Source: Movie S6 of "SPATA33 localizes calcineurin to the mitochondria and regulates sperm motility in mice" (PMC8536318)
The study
The authors look for testis-enriched proteins that may interact with sperm calcineurin, a calcium-dependent phosphatase, and make gene-modified mice with CRISPR/Cas9 to test what the candidates do in sperm. One candidate is SPATA33.

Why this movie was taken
It shows sperm from Spata33 LD/LD males, a second mutant line carrying a 9,087 bp large deletion (printed label: "Spata33 LD KO"). Movie S5 is the wild-type counterpart. Sperm from the cauda epididymis were incubated in TYH medium and filmed 10 min after incubation on an Olympus BX-53 microscope with a high-speed camera. Single panel, greyscale; no fluorescent marker is described, and sperm appear bright on a dark background. The paper divides the flagellum into midpiece, principal piece and end piece. Recorded at 200 frames per second (5 ms per frame) and played at 20 frames per second (1/10 speed); 159 frames, about 0.8 s if continuous. No clock or scale bar is seen.

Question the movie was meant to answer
How do sperm from these mutant males move, and how do their flagella bend along their length as they beat?

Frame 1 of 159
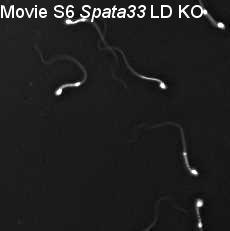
Each mouse sperm is a head pushed by one flagellum. Behind the head lies the midpiece, where a mitochondrial sheath wraps the axoneme and outer dense fibres, followed by the longer, thinner principal piece, clad in fibrous sheath, and a short end piece. Here the head and midpiece scatter light strongly and the principal piece fades toward its tip. The bright bead on several tails sits where the midpiece should end, so it is probably a retained cytoplasmic droplet, common on cauda sperm, and a handy landmark for that junction.

Dynein motors slide axonemal doublets, and alternating activity on opposite sides turns sliding into travelling bends. Other work shows that mice lacking sperm calcineurin have a stiff midpiece and infertile males, so the movie asks whether losing SPATA33, a candidate partner, similarly limits midpiece bending.

At this instant, flagella are caught in different curved shapes. The left-hand sperm carries a broad bend just beyond its bead, and the sperm in the close-up turns sharply well into its principal piece, whereas their midpieces curve more gently, the latter mainly near the neck. That fits a less flexible midpiece, but one frame cannot separate stiffness from beat phase; the test is whether these midpieces flex through whole cycles.

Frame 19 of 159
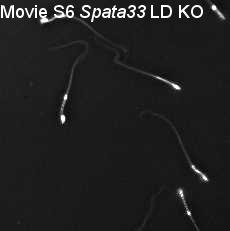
Over these 90 ms the axoneme is clearly working: dynein-driven bends travel from the front of the principal piece toward the tip, and some cells gain ground. In the upper right sperm, the bend just past the midpiece runs tailward and tightens, leaving a long, nearly straight stretch behind a head that loses its sideways tilt while the midpiece brightens. In other mouse sperm, a straight-looking tail with a bright head marks a roll, when the beat plane turns edge-on (PMC4354980), so this cell is probably rolling. The left sperm holds its deep bend near the bead while its head swings back and forth; the bend then moves away and opens, swinging the head round. Energy supply and sliding therefore seem intact.

The midpieces are not rigid, which qualifies the stiffness suggested earlier: the left one arches briefly before nearly straightening. The lower right one straightens and then looks about 30% shorter, so the angle it now makes by the bead is partly tilt out of the plane. Straight or sharply angled midpieces may therefore be projections, and the wild-type comparison remains essential.

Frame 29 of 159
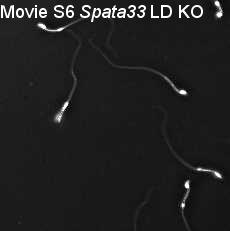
Three sperm come through probable rolls, so most of the shape change here is the beat plane turning and not the midpiece bending. In the lower right sperm, the junction by the bead closes to a sharp angle just as the midpiece looks only about 60% of its usual length, so much of that angle is tilt. As the full length returns, the angle opens, and the neck curve now lies on the opposite side from 100 ms ago. The upper right sperm stays straight while its tight bend moves tailward; then, within about 10 ms, the neck and principal piece curve again, both to the opposite sides from before. The left midpiece also looks a third shorter behind a broad, bright head, with a small kink beyond it. The upper left midpiece ends in a smooth arc.

A straight pause followed by a mirror-image waveform is what rolling gives in mouse sperm (PMC4354980), so these side changes do not show that the midpiece can reverse. In published work, SPATA33 anchors calcineurin to midpiece mitochondria, so its loss could stiffen this region while leaving dynein working, but these frames alone cannot show that.

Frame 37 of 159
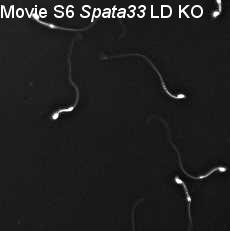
The flagella send bends tailward and rebuild them near the base, and in the lower right sperm two successive bends turn the same way. Its broad arc moves off the front of the principal piece within about 10 ms; a new bend to that same side then deepens just past the bead over the next 30 ms, swinging the head across the swimming line. The region slackens between the two without clearly reversing, so this beat is asymmetric. Its neck meanwhile keeps an opposite curve of about 30 degrees, leaving the midpiece as a shallow S.

The upper right midpiece curves smoothly between neck and principal piece, tightening over about 40 ms. Much of this is bending of its rear half, since the neck is already curved to that side; this is the clearest midpiece flexion so far and further evidence against complete rigidity. The left midpiece makes an S against a deeper bend beyond the bead, and the upper left one straightens abruptly as its bend moves into the principal piece. Partial or direction-dependent restraint remains plausible, but the left midpiece is still foreshortened, so its bend direction cannot be assigned reliably.

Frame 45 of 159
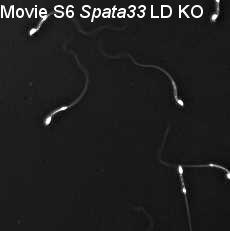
The flagella complete another reversal, and the midpieces clearly take part. In the lower right sperm, the deep bend beyond the bead moves down the principal piece and tightens into a distant turn, leaving a nearly straight stretch behind it. Its midpiece then changes from a shallow S to a single opposite arch within about 10 ms, swinging the head round. The shallow S in my last note was therefore partly beat phase, not a limit on bending.

The upper right sperm unbends from the rear of its midpiece first, keeping curvature near the neck, before the opposite bend builds around the front principal piece; several waves now occupy its tail. The left sperm opens its deep bend into a broad arc while its midpiece stays only gently curved.

Dynein switching and wave propagation remain robust. SPATA33 loss may still limit midpiece bending amplitude or favour one direction, but these midpieces are not locked. Changing head profiles still suggest rolling, so matched wild-type curvature is needed.

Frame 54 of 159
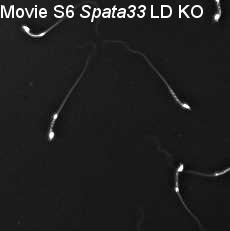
The flagella send their old bends out along the tail while the midpieces take sharply different roles. The upper left sperm gives the strongest midpiece flexion so far: over about 30 ms its midpiece rounds into one deep arch between head and bead. The axoneme can therefore bend the mitochondrial sheath and outer dense fibres strongly, at least in this cell and direction, which rules out a uniformly locked midpiece here.

The left sperm behaves differently. Its broad bend runs down the principal piece, leaving that piece almost straight, while the midpiece keeps curving gently to the same side and swings with the head. Such persistence fits resistance to reverse bending, possibly from impaired calcineurin action without SPATA33, but 45 ms may simply cover one phase. The upper right sperm similarly straightens its front principal piece, keeping curvature near the neck.

The lower right sperm reverses its curve across the bead, although its head leaves view. Variation between cells, or bend direction, now seems likelier than uniform rigidity.

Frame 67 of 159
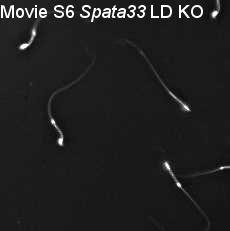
The left sperm probably rolls over, because its whole flagellum straightens for about 10 ms and then returns as a mirror image. Within a further 5-10 ms the head tilt, neck curve and principal-piece bend all lie on the opposite sides from before. Mouse sperm look straight in this way when rolling (PMC4354980), so this swap does not show the midpiece bending in reverse, and the persistent curvature seen earlier is not explained away. Afterward the principal-piece bend sharpens for about 35 ms while the neck holds its new curve at roughly 35 degrees and the rear midpiece stays almost straight.

The upper right sperm also straightens from head to far principal piece, so it may be starting a roll. The upper left one loses its deep arch within about 10 ms; its reverse bend looks sharpest at the bead, but the midpiece then looks about 30% shorter, so some curvature is hidden, and it soon arches again toward the original side. A second beaded sperm, now the lower right one since the first swam out, keeps its neck curve while a reverse bend forms beyond the bead, then straightens altogether. Direction-dependent restraint after SPATA33 loss remains possible.

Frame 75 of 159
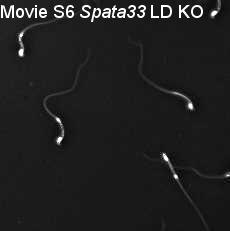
The upper right sperm comes out of its straight phase with its waveform mirrored, so it has probably rolled. As its midpiece brightens, the neck and the front principal piece curve within about 15-20 ms, each to the opposite side from 50 ms earlier, and the head tilts the other way. The reversed neck curve therefore need not mean that dynein bent the midpiece backward.

The left sperm, which shows no roll here, is easier to read. Its principal-piece bend tightens while the neck holds a steady curve of about 40 degrees; only the rear midpiece changes, flattening briefly and then arching against that bend. Another reversal sharpens farther down the tail.

In the upper left sperm, the rear midpiece does reverse: it passes from an arch to a roughly 25-degree bend the other way, shared with the bead and front principal piece, while the neck keeps its old-side curve. The midpiece as a whole thus looks only like an S. The lower right sperm gains ground with its midpiece nearly straight and briefly shortened, so it too is probably rolling. Restraint, if present, seems to sit in the front midpiece and neck.

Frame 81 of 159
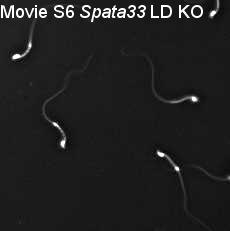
The flagella switch bending direction again, but the switch spares the neck. In the upper right sperm, the rear midpiece drops its arch and bends the opposite way within about 15 ms, and this bend deepens into the front principal piece, swinging the head across. The neck hardly takes part, holding a curve of about 30-35 degrees to its old side. The left sperm's rear midpiece likewise relaxes toward the straight while its neck stays curved. A travelling wave alone might leave some lag near the head, but a neck that barely changes through a swing this large points to restraint there.

The lower right sperm ends its straight phase with the neck curved on the opposite side from before, joining the front principal piece in one arc. That side change after a straight, shortened phase is best read as a completed roll.

The upper left sperm holds its S for about 10-15 ms, then its rear midpiece swings back into the deep arch toward the original side about as quickly. Its neck never changes side, so in this cell too the front is the steadier part.

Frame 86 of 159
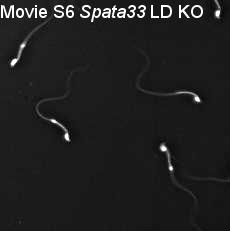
The flagella send the last reverse bend down the tail and begin another half-beat, and the front of the midpiece does not join that reversal. In the upper right sperm, the neck curve eases by only about 10 degrees in 10 ms before returning to its old value, while the rear midpiece swings to join it, tipping the head, and the opposite bend runs into the principal piece.

The upper left midpiece holds its deep arch for about 10 ms, straightens just as fast, then begins an S as its rear half bends the other way together with the bead. The lower right sperm keeps its neck curve while its principal piece bends the opposite way, and the left midpiece stays arched while the bend beyond its bead stays deep.

Dynein-driven waves still propagate well, so motor activity seems intact while the neck and front midpiece behave almost like a fixed curve. A local restraint after SPATA33 loss would do this, although part of the steady angle may be the way the mouse head sits on its neck. The side changes seen so far came with straight, roll-like phases and do not count against it.

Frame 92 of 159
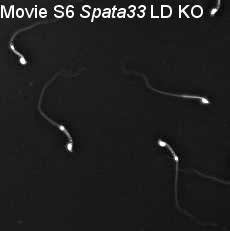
The flagella clear old bends toward their tips, and the upper right neck proves able to relax. Its curve holds at about 35 degrees for 20 ms, then eases to roughly half within 10 ms as the rear midpiece and front principal piece straighten and the old waves run off the tail. That region is not fixed in its curve, although it has not reversed.

In the lower right sperm, the neck curve stays on the same side with little change, and curvature toward that side builds behind it across the bead, making one arc while the principal piece straightens farther back. The left midpiece stays arched, its neck almost unchanged, as the opposite bend beyond its bead moves tailward and opens.

The upper left sperm swings its head across over about 30 ms. Its rear midpiece shares fully in that swing, bending about as far as the bead does, and only the neck keeps its old-side curve, so the midpiece makes an S. Restraint after SPATA33 loss, if it acts in this cell, would therefore lie near the neck, though normal beat asymmetry or out-of-plane bending could give the same picture.

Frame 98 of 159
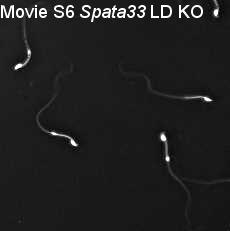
The flagella start another half-beat, and the necks again change least. In the upper left sperm, the rear midpiece passes from its reverse bend through nearly straight to a deep arch toward the original side within about 20 ms, then holds it. This rear half can thus bend strongly both ways, while the neck stays curved to one side. The head looks longer and the midpiece fuller in length at each deep arch, so the reverse phase is partly tilted out of the plane.

In the left sperm, the old bend beyond the bead has opened and moved tailward, and a new bend to the same side now deepens there over about 30 ms, its curvature reaching forward to the bead. The rear midpiece flattens against it, and the neck keeps its opposite curve of about 30-35 degrees. The lower right sperm sends its old arc down the tail and forms a reverse bend just past the bead, its midpiece only straightening so far. The upper right midpiece stays nearly straight with a slight neck curve on the same side. Reversal seems easier behind the neck, as a partly stiff midpiece would predict, though wave timing could explain it.

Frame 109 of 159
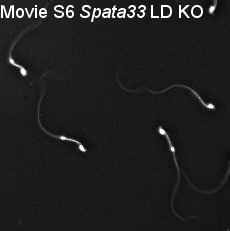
The upper right sperm probably rolls again, because its neck changes side just after the front of its tail has run straight. Its old neck curve deepens over about 15 ms with a long straight stretch behind it, then flattens and flips within about 10 ms. A broad arch rises across the rear midpiece and front principal piece on the opposite side from this cell's previous principal-piece bends. Neck and tail thus swap sides together, as in a roll (PMC4354980), so this is not good evidence that the neck can reverse.

The beaded sperm keep their sides. The upper left one loses its deep arch within about 20 ms and swings back through its rear midpiece and bead, though the midpiece then looks about a quarter shorter, which sharpens the apparent turn. In the lower right sperm, the reverse bend past the bead runs tailward while the neck stays curved to its earlier side. The left midpiece re-arches to its old side and then relaxes rear first, its neck almost unchanged.

Dynein-driven waves clearly pass freely beyond the bead, so SPATA33 loss probably affects the neck and front midpiece if it limits bending at all; normal asymmetry remains an alternative.

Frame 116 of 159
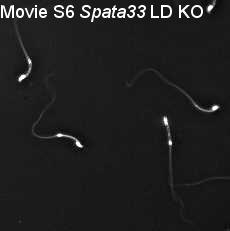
The flagella complete another half-beat, and the upper right sperm repeats its earlier pattern in mirror image. The neck holds its new curve at about 30-35 degrees while curvature to that side spreads back through the rear midpiece over about 35 ms, and the older arch moves down the principal piece toward the tip. The rear midpiece therefore flexes clearly in this mutant cell, but relative to the neck it bends just as it did before the probable roll, so no new bending direction has been shown.

The upper left rear midpiece swings from its reverse bend into the deep arch toward its original side within about 20 ms, then holds it. The left midpiece flattens slightly at its rear and re-arches to its old side as the principal-piece bend behind it tightens. In the lower right sperm, the reverse bend just past the bead opens tailward and the midpiece only straightens, although its head narrows, so tilt could hide curvature.

Any restraint from losing SPATA33 is thus partial: the rear midpieces flex, while the necks keep one side except where a cell appears to roll. Wild-type behaviour remains the needed comparison.

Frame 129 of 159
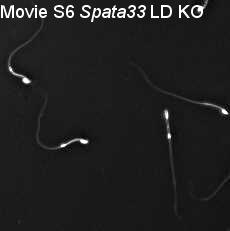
The flagella cross into another half-beat, and the upper right sperm probably rolls back. Its neck, midpiece and principal piece all straighten within about 20 ms as the midpiece brightens; over the next 35 ms a gentle curve rebuilds on the original side at the neck, with the principal piece curving the opposite way from its last bends. Both swapped together through a straight phase, so this cell has shown two faces of one asymmetric beat, not a midpiece that bends freely both ways.

The upper left sperm holds its deep arch for about 20 ms, straightens within 15 ms, then swings its head across. The new bend includes the bead and rear midpiece, while the neck keeps an old-side curve. The left sperm shows a similar S: the principal-piece arc reaches the rear midpiece, the neck stays curved the old way, and the head lifts. SPATA33 loss could stiffen the front midpiece, but a phase lag along a normal wave looks similar.

The lower right sperm sends its bends off the tip and goes nearly straight, with a narrowed head and, for a time, a shorter-looking midpiece, so it is probably rolling too.

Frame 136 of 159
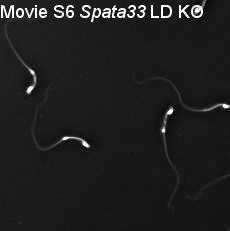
The flagella launch the next half-beat, and in the left sperm the rear midpiece comes round to the side that the neck has held all along. Over 25-35 ms curvature fills the rear half back to the bead, making the whole midpiece one arch and tipping the head, while the opposite principal-piece bend moves tailward. The neck itself stays at about 30 degrees, as it has for some 80 frames through repeated principal-piece beats. Such constancy is hard to explain by phase lag alone, though the fixed set of the head on the neck may supply part of the angle.

The upper left rear midpiece straightens within about 10 ms, then rounds again into its deep original-side arch.

The upper right sperm sends its gentle arch into the principal piece. A deeper reverse bend then forms across the rear midpiece and front principal piece within about 15 ms, with the old curve kept near the neck.

The lower right sperm rebuilds one arc through neck and principal piece as its head broadens, now with the neck curved to the opposite side, so rolling did probably intervene. Restraint of the front midpiece after SPATA33 loss remains plausible but unproven.

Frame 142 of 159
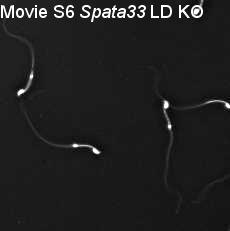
The flagella pass their bends back across the midpiece-principal piece junction, and three of four necks keep their old-side curve. In the upper right sperm, curvature to the neck's side fills the rear midpiece over 30 ms, pushing the opposite bend tailward, while the neck itself changes little. The left sperm gains ground as its principal-piece bend opens into a broad arc and its midpiece flattens rear first, keeping curvature at the neck. In the lower right sperm, the shared arc straightens within about 20 ms; a reverse bend then forms around the bead within 10 ms, leaving a shallow S in the midpiece.

The upper left sperm shows a clean handover: its deep arch opens over about 15 ms while the same-side curve builds in the front principal piece, so the bead is no barrier to dynein-driven waves.

Recurring neck curves suggest the front midpiece resists changing while the rear swings past it, as SPATA33 loss might predict, but head-neck mechanics or an asymmetric normal beat could do the same.

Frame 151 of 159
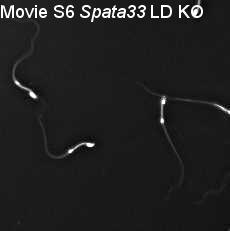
The flagella begin another half-beat, and the upper left sperm again reverses everywhere but its neck. Its arch flattens within about 15 ms; over the next 30 ms an opposite bend builds across the rear midpiece and bead and deepens into the front principal piece, swinging the head across. The rear midpiece turns by nearly 30 degrees, about as far as it bends in the arch, while the neck keeps its old-side curve, so the midpiece as a whole reads as an S. That pattern recurs beat after beat.

In the left sperm, the broad principal-piece arc tightens instead of opening further, while another bend sharpens nearer the tip. The neck stays curved to its old side; the head then tips up as the rear midpiece straightens, within about 10 ms.

The lower right sperm sends its reverse bend tailward and starts the next at the bead behind a nearly straight midpiece, though its narrowed head and shorter-looking midpiece suggest rolling. The upper right midpiece flattens as its head leaves view.

Dynein-driven waves remain vigorous beyond the neck, so SPATA33 loss, if limiting, probably acts locally on the front of the midpiece.

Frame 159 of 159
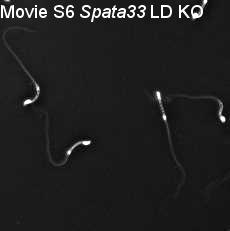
The flagella end the movie mid-beat, with rear midpieces and principal pieces that swing while the necks mostly keep one side. In the upper left sperm, the S straightens within about 5-10 ms, then the midpiece rounds into its deep original-side arch over the next 25-30 ms, turning the head right across the swimming line. The reverse bend meanwhile leaves as a travelling wave, with the principal piece straight behind the bead.

The left midpiece, which had straightened at its rear, re-arches to its old side as the opposite bend behind the bead tightens; its neck has kept one side for about half a second. The upper right sperm turns steeply through its rear midpiece and front principal piece, keeping slight opposite curvature at the neck. The lower right midpiece stays nearly straight while the angle at its bead opens, though its head remains narrow.

Dynein-driven waves therefore remain vigorous, while the front of the midpiece changes little within each beat. Published work reports an inflexible midpiece without SPATA33, explained by calcineurin missing from the mitochondria. This movie fits stiffness concentrated near the neck, with the upper left cell the most flexible behind it.

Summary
Axonemal dyneins slide doublets on alternating sides of each flagellum, and the resulting bends travel tailward and push the head forward. Throughout the 0.79 s, waves ran vigorously down the principal piece, about one every 75 ms in the left sperm, so motor activity and energy supply seem intact. The sperm entering from below gained nearly six head-to-bead lengths.

Midpieces took unequal shares. Necks kept their curve on one side through successive beats, while rear midpieces swung past them. The left neck held about 30-40 degrees to one side from 285 ms to the end. The upper left sperm was the most flexible: its rear midpiece bent roughly 40 degrees one way and 30 the other in each beat, yet its neck kept its side.

Where a neck did change side (left at about 270-285 ms; upper right near 135, 330, 530 and 605 ms), the neighbouring tail usually straightened first and the whole waveform came back mirrored. That marks rolling in mouse sperm (PMC4354980), so these are probably not midpiece reversals.

"Lower right sperm" covers two cells. The head of the first left view around 225 ms; later notes describe the one from below.

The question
Largely answered. These mutant sperm swim by propagating bends, and their principal pieces bend deeply, but the front of the midpiece hardly changes within a beat. Frames 76-81 show it in the upper right cell: the rear midpiece reverses while the neck stays at 30-35 degrees. Controls differ. In the paper's heterozygous movie (S3), neck angle typically changed by 13-28 degrees in 15 ms and the neck curve relaxed between beats, lasting 40-80 ms at most; wild-type sperm (S5) were more varied but mostly similar. The five sperm here changed by 3-5 degrees and kept one side for 100-515 ms. The second mutant line (S4) looked like this one. This agrees with the published inflexible midpiece. It is not total rigidity: frames 54 and 159 show deep arches in the upper left cell. Limits are few cells, flat projections and crowded wild-type sperm, and the movie cannot show calcineurin itself.

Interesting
First, stiffness may be concentrated near the neck, since rear midpieces swing while the front holds (frames 81, 129). I am fairly sure of the pattern, less of the cause, because part of the steady angle may be the set of the head on the neck. Mapping curvature in three dimensions in mutant, wild-type and calcineurin-inhibited sperm would separate the two.

Second, the upper left cell shows how much flexibility can remain behind the neck. Beads, probably cytoplasmic droplets, do not explain it, since flexible control sperm carry them too. Whether cells differ in residual calcineurin or maturity is a guess; imaging single sperm and then staining them for calcineurin would test it.

Third, rolling can pass for a bend reversal. Side changes with a straight, brightened or shortened midpiece recur in several cells (frames 25, 55, 122). I am fairly confident of this reading; tracking the hooked head face together with the flagellum would settle which side each bend belongs to.

